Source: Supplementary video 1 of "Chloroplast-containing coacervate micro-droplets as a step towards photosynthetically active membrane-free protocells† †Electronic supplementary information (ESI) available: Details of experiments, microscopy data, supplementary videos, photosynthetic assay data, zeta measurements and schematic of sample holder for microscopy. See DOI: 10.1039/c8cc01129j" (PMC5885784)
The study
The authors mix intact chloroplasts isolated from spinach (Spinacia oleracea) leaves with membrane-free, polymer-rich liquid droplets (coacervates) made from PDDA and carboxymethyl-dextran, as a model of synthetic protocells. There are no living cells in the sample.

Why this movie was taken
It follows one chloroplast and one droplet at close range. The droplets were prepared with a positive surface charge (about +20 mV in pure water); isolated chloroplasts carry a negative one (about -25 mV). For this type of imaging, a chloroplast suspension was added to droplets sedimented on a glass coverslip and viewed in situ. Single-panel optical (bright-field) microscopy; green is the chloroplast's natural pigment, not a fluorescent label. The round, low-contrast object is the droplet. Isolated chloroplasts are curved circular plates about 5 µm wide and 1 µm thick, and look grainy. Shown in real time; no clock or scale bar is visible in the frames supplied.

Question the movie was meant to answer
How, if at all, do a negatively charged chloroplast and a positively charged droplet interact, and over what time?

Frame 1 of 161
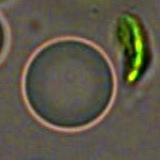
The chloroplast and the coacervate droplet are still separate: a thin strip of medium lies between the droplet's outline and the near end of the organelle, and the droplet shows no chlorophyll inside. In a leaf, the chloroplast's double envelope encloses the stroma and the thylakoids, whose stacked, chlorophyll-rich grana capture light and make an isolated chloroplast look grainy. Here natural pigment provides the colour, and the long, bent profile fits a cupped plate seen tilted toward its edge, with its hollow side roughly facing the droplet.

The droplet has no membrane. PDDA, a polycation, and carboxymethyl-dextran, a polyanion, condense into a hydrated liquid, and interfacial tension probably keeps its outline smooth and circular. If the chloroplast is about 5 µm long, the droplet is roughly 6–7 µm across.

The experiment asks whether opposite surface charges make the two bind, and whether the chloroplast then stays on the surface, spreads over it or enters. The gap looks like about half a micrometre. In salty media, charge attraction is usually screened within nanometres, so Brownian motion or drift would probably have to close most of it. One frame cannot show whether the chloroplast is already approaching, nor prove that its envelope is intact.

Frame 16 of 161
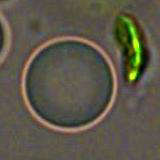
The chloroplast is still free of the droplet and is gently rocking in the medium. Its far end has swung about 0.2 µm toward the droplet while the near end has hardly moved, a turn of only a few degrees that came with some back-and-forth wobble. The pigmented band also looks straighter. A rigid plate rolling slightly would change its profile this way, so the organelle itself need not have bent.

Thermal agitation alone could probably produce this: a 5 µm disc in water typically turns several degrees in half a second, although glass nearby would slow it. A weak flow is also possible. The swing therefore isn't evidence of electrostatic attraction yet, especially as the near end, where attraction should be strongest, has not closed the strip of medium. The droplet remains round, with no bulge toward the chloroplast and no pigment inside, so there is no sign of contact or wetting.

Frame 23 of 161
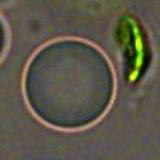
The chloroplast has rocked back, undoing most of its earlier swing, so it still looks free in the medium rather than drawn in by the droplet. Its far end and middle have moved about 0.2 µm away from the droplet, while the near end has hardly shifted. The pigmented band is bowed again, its hollow side toward the droplet. This return of the curved profile fits a stiff, cupped plate rolling one way and then the other, with no need for the envelope or thylakoids to bend.

The reversal strengthens the case for Brownian rocking, since steady attraction should favour movement toward the droplet. Slight back-and-forth flow remains possible. The near end's relative stillness could mean that it drags on the glass or is weakly held there, but this is a guess. About half a micrometre of medium still separates it from the droplet, which remains round and free of pigment, so binding has not visibly begun.

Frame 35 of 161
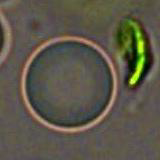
The chloroplast is now sliding past the droplet, with its near end leading. Both ends have shifted about 0.2–0.3 µm along the organelle's length, the near end making most of its move at the start and the far end catching up with a pause on the way. The neighbouring droplet stayed put, so the chloroplast itself moved. The near end's movement weakens my earlier guess that it was held on the glass.

The path runs mostly alongside the droplet's surface, so attraction straight toward the droplet isn't needed to explain it. Thermal motion could probably carry a body this size that far in under half a second, though weak flow remains possible. The chloroplast's pale inner part now reaches slightly closer to the droplet and the pigmented band looks more sharply bowed, which fits further rolling of a cupped plate as well as any true bending.

A strip of medium of roughly half a micrometre remains. The droplet's outline is undisturbed and no pigment has entered it, so binding still isn't visible.

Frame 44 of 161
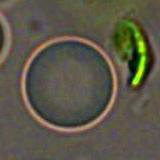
The chloroplast is turning beside the droplet rather than docking. Its far end and pale inner part moved about 0.2 µm toward the droplet's side first; then the near end swung a similar distance away, a turn of roughly 5°. Opposite movements of the two ends fit tumbling better than a straight pull on the whole organelle, and Brownian torque is probably enough, though uneven flow could also turn it.

The pale part now looks greener, broader and more sharply bounded. Probably the cupped plate has rolled so that more of its thinner, face-on side is visible or in focus; new pigment or true folding isn't needed.

The rim of this pale part, rather than the near end, now seems closest to the droplet. That could decide which patch of envelope, whose lipids include negatively charged sulfolipid and phosphatidylglycerol, touches first. Medium still separates the two, and the droplet remains round and pigment-free, so there is no visible binding.

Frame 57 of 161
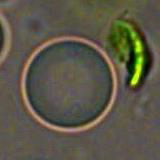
The chloroplast has made its first net approach to the droplet, led by the far end and the rim of the pale, face-on part. The far end moved roughly 0.3–0.5 µm toward the droplet's side, the middle of the pigmented band about 0.2 µm, and the near end only about 0.1 µm, so the organelle swung about 6° as it came in. The far part of its band came closer in every new image, whereas earlier swings were followed by reversals. The middle of the band drew back once on the way, and its inward move mostly undid the outward turn before it.

This supports the idea that the rim will be the first part to touch. A steady pull should grow as the gap closes, but a swing of this size, in steps no larger than the earlier ones, still fits Brownian wandering or weak flow. Longer-range attraction, perhaps from ions or free PDDA around the droplet, is a guess.

A thin strip of medium, now perhaps 0.3–0.4 µm, still appears to separate the two, although blurred edges nearly overlap. The droplet remains round, unmoved and pigment-free, so the chloroplast is closer but not visibly bound.

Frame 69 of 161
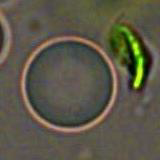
The chloroplast has turned again and slipped along the droplet's surface, instead of continuing inward. The far half of its pigmented band first swung about 0.2 µm toward the droplet; later, and faster, the organelle slid 0.2–0.3 µm along its length while the near end swung about 0.2 µm outward. This weakens the idea of a pull that grows as the gap narrows, since the last approach hasn't become capture. Brownian motion or weak flow is still enough. Close to a surface, squeezing out the medium slows direct approach more than sideways sliding, which may favour this path.

The band looks more sharply angled at mid-length and the pale face narrower. A cupped plate rolling would explain both, although slight flexing can't be excluded.

The rim of the pale face remains closest to the droplet, with blurred edges making contact hard to judge. The droplet's smooth outline and pigment-free interior show no wetting or uptake.

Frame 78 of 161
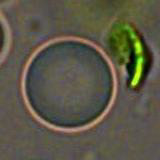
The chloroplast is swinging back beside the droplet, reversing the outward turn of its near end. That end has moved about 0.2 µm toward the droplet, most clearly late in the interval, while the far half of the pigmented band moved a similar distance away more steadily, a turn of roughly 7°. Opposite movement of the two ends again fits thermal rocking, or uneven flow, better than a pull on the whole organelle.

The pale face has broadened as the band drew away from it, probably because the cupped plate rolled to show more of its granular, thylakoid-filled face. Its rim nearest the droplet has hardly shifted. That could be the first hint of a pivot held by weak adhesion, but a turn centred near there by chance would look the same.

A narrow strip still seems to separate the rim from the droplet, whose outline is not pulled outward and whose interior contains no pigment. Binding therefore remains unproven.

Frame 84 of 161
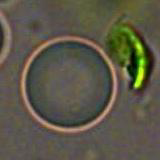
The chloroplast is rolling further open beside the droplet, presenting more of its grainy, thylakoid-filled face while its pigmented band moves away. The band and near end shifted about 0.2 µm outward and slightly along the organelle's length. The near end moved out in two similar steps, undoing its last swing. Meanwhile, the rim of the pale face crept roughly 0.1–0.2 µm toward the droplet. A stiff, cupped plate turning about its long axis would separate band and rim this way, although slight flexing remains possible.

Because the rim has now moved, my earlier hint of a fixed adhesive pivot is weaker. A pull acting on the rim alone could roll the plate face-first, but so could Brownian torque, and one short interval can't separate them. The rim and droplet edges almost merge here, so touching is possible but unproven. The droplet shows no bulge, shift or pigment inside, so neither wetting nor uptake is visible.

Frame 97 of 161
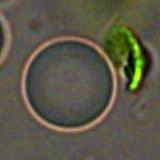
The chloroplast has come in toward the droplet almost as a single body, and its pale face now appears to meet the droplet's edge. It first rocked in and back out, slipping slightly along its own length; then, in two successive steps, the near end, the pigmented band and the face's lower tip all shifted about 0.2–0.3 µm inward, with some sliding forward. Little turning accompanied this, unlike the earlier rocking, and it undid the band's outward move.

Both ends advancing together is what a pull between negative envelope and positive droplet would give. Each step was no larger than those of earlier swings that reversed, though, so thermal motion can still cover this distance in a few tenths of a second, and the approach needs to persist before it counts as capture.

I can no longer resolve medium at the closest point, though overlap at different depths would look similar. The droplet stayed put and smoothly round, with no visible pigment inside: contact is plausible, but wetting or uptake isn't visible.

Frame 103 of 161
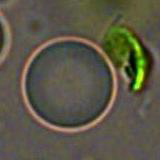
The chloroplast has kept the rim of its pale face against the droplet's edge while its near end swings away, so the whole-body approach hasn't become full capture. The near end first held its place, then moved about 0.2–0.3 µm outward. The middle of the pigmented band moved roughly half as far and the face's lower tip barely at all, a turn of a few degrees. The far part of the face, tilting slightly toward the droplet's side, looks greener and more sharply rounded, probably because the cupped plate has rolled further into view.

Motion that is smallest beside the droplet is what a plate hinged on a small adhesive patch would do, perhaps with PDDA bridging to the negative envelope. The earlier hint of a pivot soon dissolved, though, and Brownian rocking about that region would look the same. The droplet remains round, with no visible pull on its surface or pigment inside, so contact stays plausible but wetting and uptake aren't visible.

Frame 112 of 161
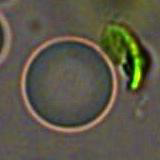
The chloroplast is drawing in along the droplet's edge again, this time led by its far part. The far end moved roughly 0.3 µm, mostly sliding round the droplet. The pigmented band moved 0.2–0.3 µm inward and the near end almost 0.2 µm, undoing much of its last outward swing, while the lower tip of the face hardly moved. The band advanced in nearly equal steps rather than accelerating, so a pull that strengthens with closeness isn't evident. The band closed on the face, so the plate probably also rolled slightly edge-on.

The face's rim now lies along a longer stretch of the droplet's outline, as spreading adhesion between negative envelope and positive surface would produce. The rim has stayed at that edge since the whole-body approach, which makes contact more likely, but it still slides, so any attachment is loose or mobile. Thermal drift pressed close to the surface remains possible. Medium still separates the near end from the droplet, which remains round and pigment-free, with no visible wetting or uptake.

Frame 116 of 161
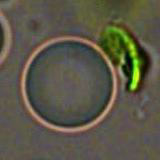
The chloroplast is settling a little further against the droplet, continuing the last approach instead of rebounding. The pigmented band moved roughly 0.15 µm inward at mid-length and the near end about 0.1 µm, while the face's rim stayed at the droplet's edge and its lower tip edged closer. With the rim hardly able to advance and the band still coming in, the face narrowed. Probably the cupped plate is rolling against the droplet, bringing more of its rim alongside.

This persistence makes adhesion between the negative envelope and the positive surface more likely, perhaps as PDDA chains and mobile ions rearrange to pair with envelope charges. The step is small, though, and earlier advances reversed, so Brownian motion isn't ruled out.

The droplet's edge beside the face looks slightly tinted, probably from optical overlap or colour blur, not pigment transfer. The droplet hasn't bulged or shifted, and medium still separates it from the near end, so there is no visible engulfment.

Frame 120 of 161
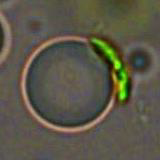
The droplet has captured the chloroplast. Between one new camera image and the next, probably under 0.2 s, the whole organelle jumped by roughly 1.2–1.5 µm, its far end moving most directly inward while its near end mainly slid round the droplet. It rolled edge-on, so that its pale face disappeared and its pigmented band now follows the droplet's curve. That is several times any earlier step and too far and too fast for Brownian motion. Flow is unlikely too, as the droplet stayed put. The departing organelle uncovered a small round body in the medium, whose outer edge lies where the organelle's dark outer flank had bulged. It was probably there all along, partly hidden, and it looks like a small droplet out of focus.

The rim contact probably spread like a zipper: PDDA paired with negative envelope groups, releasing counterions, while wetting of the envelope pulled the plate flat, hollow side inward. Surface forces over micrometres can far exceed thermal energy, even at low interfacial tension. In other work, coacervates wet oppositely charged lipid membranes, while pairs of like charge did not (PMC9354246).

Along the far half, the droplet's outline is interrupted, so the plate may be partly wetted or slightly sunk in; along the near half, the outline persists. No pigment has spread inside, so this is surface binding, not engulfment.

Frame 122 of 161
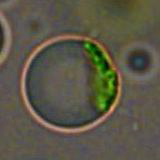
The droplet has engulfed the chloroplast. By the next camera image, probably about 0.1 s later, its outline has closed around the organelle's outer side, and the near end has moved by about 1.5 µm, roughly 1 µm of it inward and the rest around the droplet, the far end much less. My last note's "surface binding" was therefore only a brief, partly wetted stage.

The coacervate probably wets the envelope almost completely: PDDA pairing with negative envelope groups would make this interface cheaper than envelope against water, so the advancing liquid edge pulls the plate in. With no membrane to breach, the droplet only has to flow and reseal. Its surface now bulges about 0.3 µm beside the near half and about 0.25 µm over the far tip, and is flattened and kinked between them, so the liquid is draped over a stiff body and may still be relaxing. That deformation argues against mere overlap at different depths.

The plate has rolled to expose its grainy face again. Pigment remains in the organelle, but chlorophyll is thylakoid-bound, so this doesn't prove the envelope is intact.

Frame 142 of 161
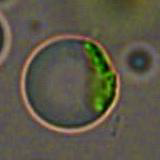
The chloroplast remains held inside the droplet's edge, and the fast capture has given way to settling. The bulge beside its near half shrank by about 0.1 µm, almost entirely in the first few frames, as interfacial tension would do by rounding the liquid surface. The near end sank about 0.2 µm deeper, half of that at once and the rest over the following images. The earlier rocking has nearly stopped: after the first step the organelle shifts by only about 0.01–0.03 µm between images, compared with about 0.1 µm before capture. Adhesion and the viscous polymer phase probably damp it.

The flattening and kink along the far half persist, as does the smaller bulge over the far tip. A free liquid surface this small should probably round up faster, so the envelope may still be pinning it there, with a patch of the outer face bare or covered by only a thin film. "Engulfed" in my last note was therefore too definite: the near half looks immersed, but full wetting of the far half is unproven, although an outline can be traced outside it. Pigment still hasn't spread into the droplet, so the thylakoids show no visible dispersal.

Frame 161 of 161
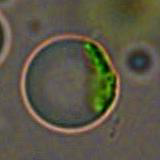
The chloroplast stays captured, and its arrangement with the droplet has stopped changing within what these images can show. Both ends and the droplet's outline hold their places, while specks in the medium outside still jiggle, so adhesion and viscous coacervate are probably what suppress the organelle's rocking.

The small pigmented loop around a dark spot beside the kink shows no steady change, so the envelope and thylakoids give no sign of relaxing there. Its slight changes in sharpness from image to image go back and forth, as focus or image noise would produce.

The lasting flattening and kink suggest a stalled balance: interfacial tension tries to round the liquid, while a stiff plate, or a contact line pinned on its envelope, resists. Full coverage of the far half therefore remains unproven.

Overall, seconds of Brownian-like wandering, with a net turn of about 20° that brought the face to the droplet, ended in capture within a fraction of a second, with no visible release or pigment spread afterward. Opposite charge fits this well, but one pair in one movie, without a charge control in the same field, cannot prove it.

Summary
The system pairs a spinach chloroplast, whose envelope is negatively charged, with a membrane-free droplet of PDDA and carboxymethyl-dextran. No clock is visible, so times are frame numbers; at an assumed 25–30 frames per second, the movie lasts about 5–6 s. Each camera image is repeated for one to five frames, so only about 51 moments were recorded, roughly 0.1 s apart.

Through frame 84, the chloroplast rocked, rolled and slid beside the droplet, often reversing, as Brownian motion or weak flow would produce. By frame 97, its pale face appeared to meet the droplet's edge, and by frames 112–116 more of its rim lay alongside. From the start to frame 116 it had turned by about 20° overall, bringing its far end about 1 µm across toward the droplet's side. Between frames 116 and 122, two camera images and probably within about 0.25 s, it jumped inward, rolled, and the droplet's outline closed around its outer side. Charge pairing probably made the envelope wettable, and interfacial tension then probably drew the organelle in.

By about frame 129, the droplet's bulge had relaxed slightly, and by frame 142 the near end had settled about 0.2 µm deeper. To frame 161, the chloroplast stayed almost motionless at the droplet's margin, with a flattened, kinked outline over its far half and no visible pigment spread.

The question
The chloroplast and droplet do interact: after slow wandering and probable contact, the droplet captured the organelle abruptly and kept it. Frames 1–84 show the unbound state, 97–116 probable contact, 116–122 capture, and 142–161 retention. The movie answers clearly that capture occurs and sets an upper limit on how long its final step takes; the step itself is too fast for these images to follow. It answers only partly how, because it holds no charge comparison. The study's companion movie of a negatively charged droplet supplies one: a chloroplast end stays at that droplet's edge and rolls there for the whole recording of about 400 images, with no spreading or uptake. This supports opposite charge as the cause. It also shows that apparent touching is not binding. In liposomes, too, coacervates wet oppositely charged membranes but not like-charged ones (PMC9354246). One pair of each kind still can't show how often capture happens. Complete immersion is also unproven, because the kinked far half may remain bare or thinly covered. In the companion movie of chloroplasts wetted at a positive droplet's surface, the outline stops at the plate's rim; here it can be traced outside the plate, which favours coverage. Retention was followed for only 1–2 s.

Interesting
First, capture lagged behind apparent contact by about 20 frames. Thin medium may have had to drain, or a small wetted patch may have had to form before spreading. Confidence is moderate to low, because overlap in depth could mimic contact. High-speed interference imaging of many pairs at different salt concentrations would test this.

Second, the chloroplast stopped at the droplet's margin beneath a persistent kink, with the liquid bulging over both of its ends. The stiff plate may resist rounding, or envelope patches may pin the liquid edge. The shape is clear, but its cause is uncertain. Confocal imaging of labelled coacervate and envelope, followed for minutes, would show the coverage.

Third, a small round body was uncovered when the organelle left, where its dark outer flank had bulged. It is most likely a small neighbouring droplet out of focus, since similar bodies lie free in the study's other movies; a detached vesicle is less likely. If it is a positive droplet, it may have been lightly holding the organelle before capture, which is a guess. Confidence in its identity is moderate. Labelled coacervate and envelope lipids would identify it, and chlorophyll fluorescence or oxygen assays would test whether captured chloroplasts remain functional.

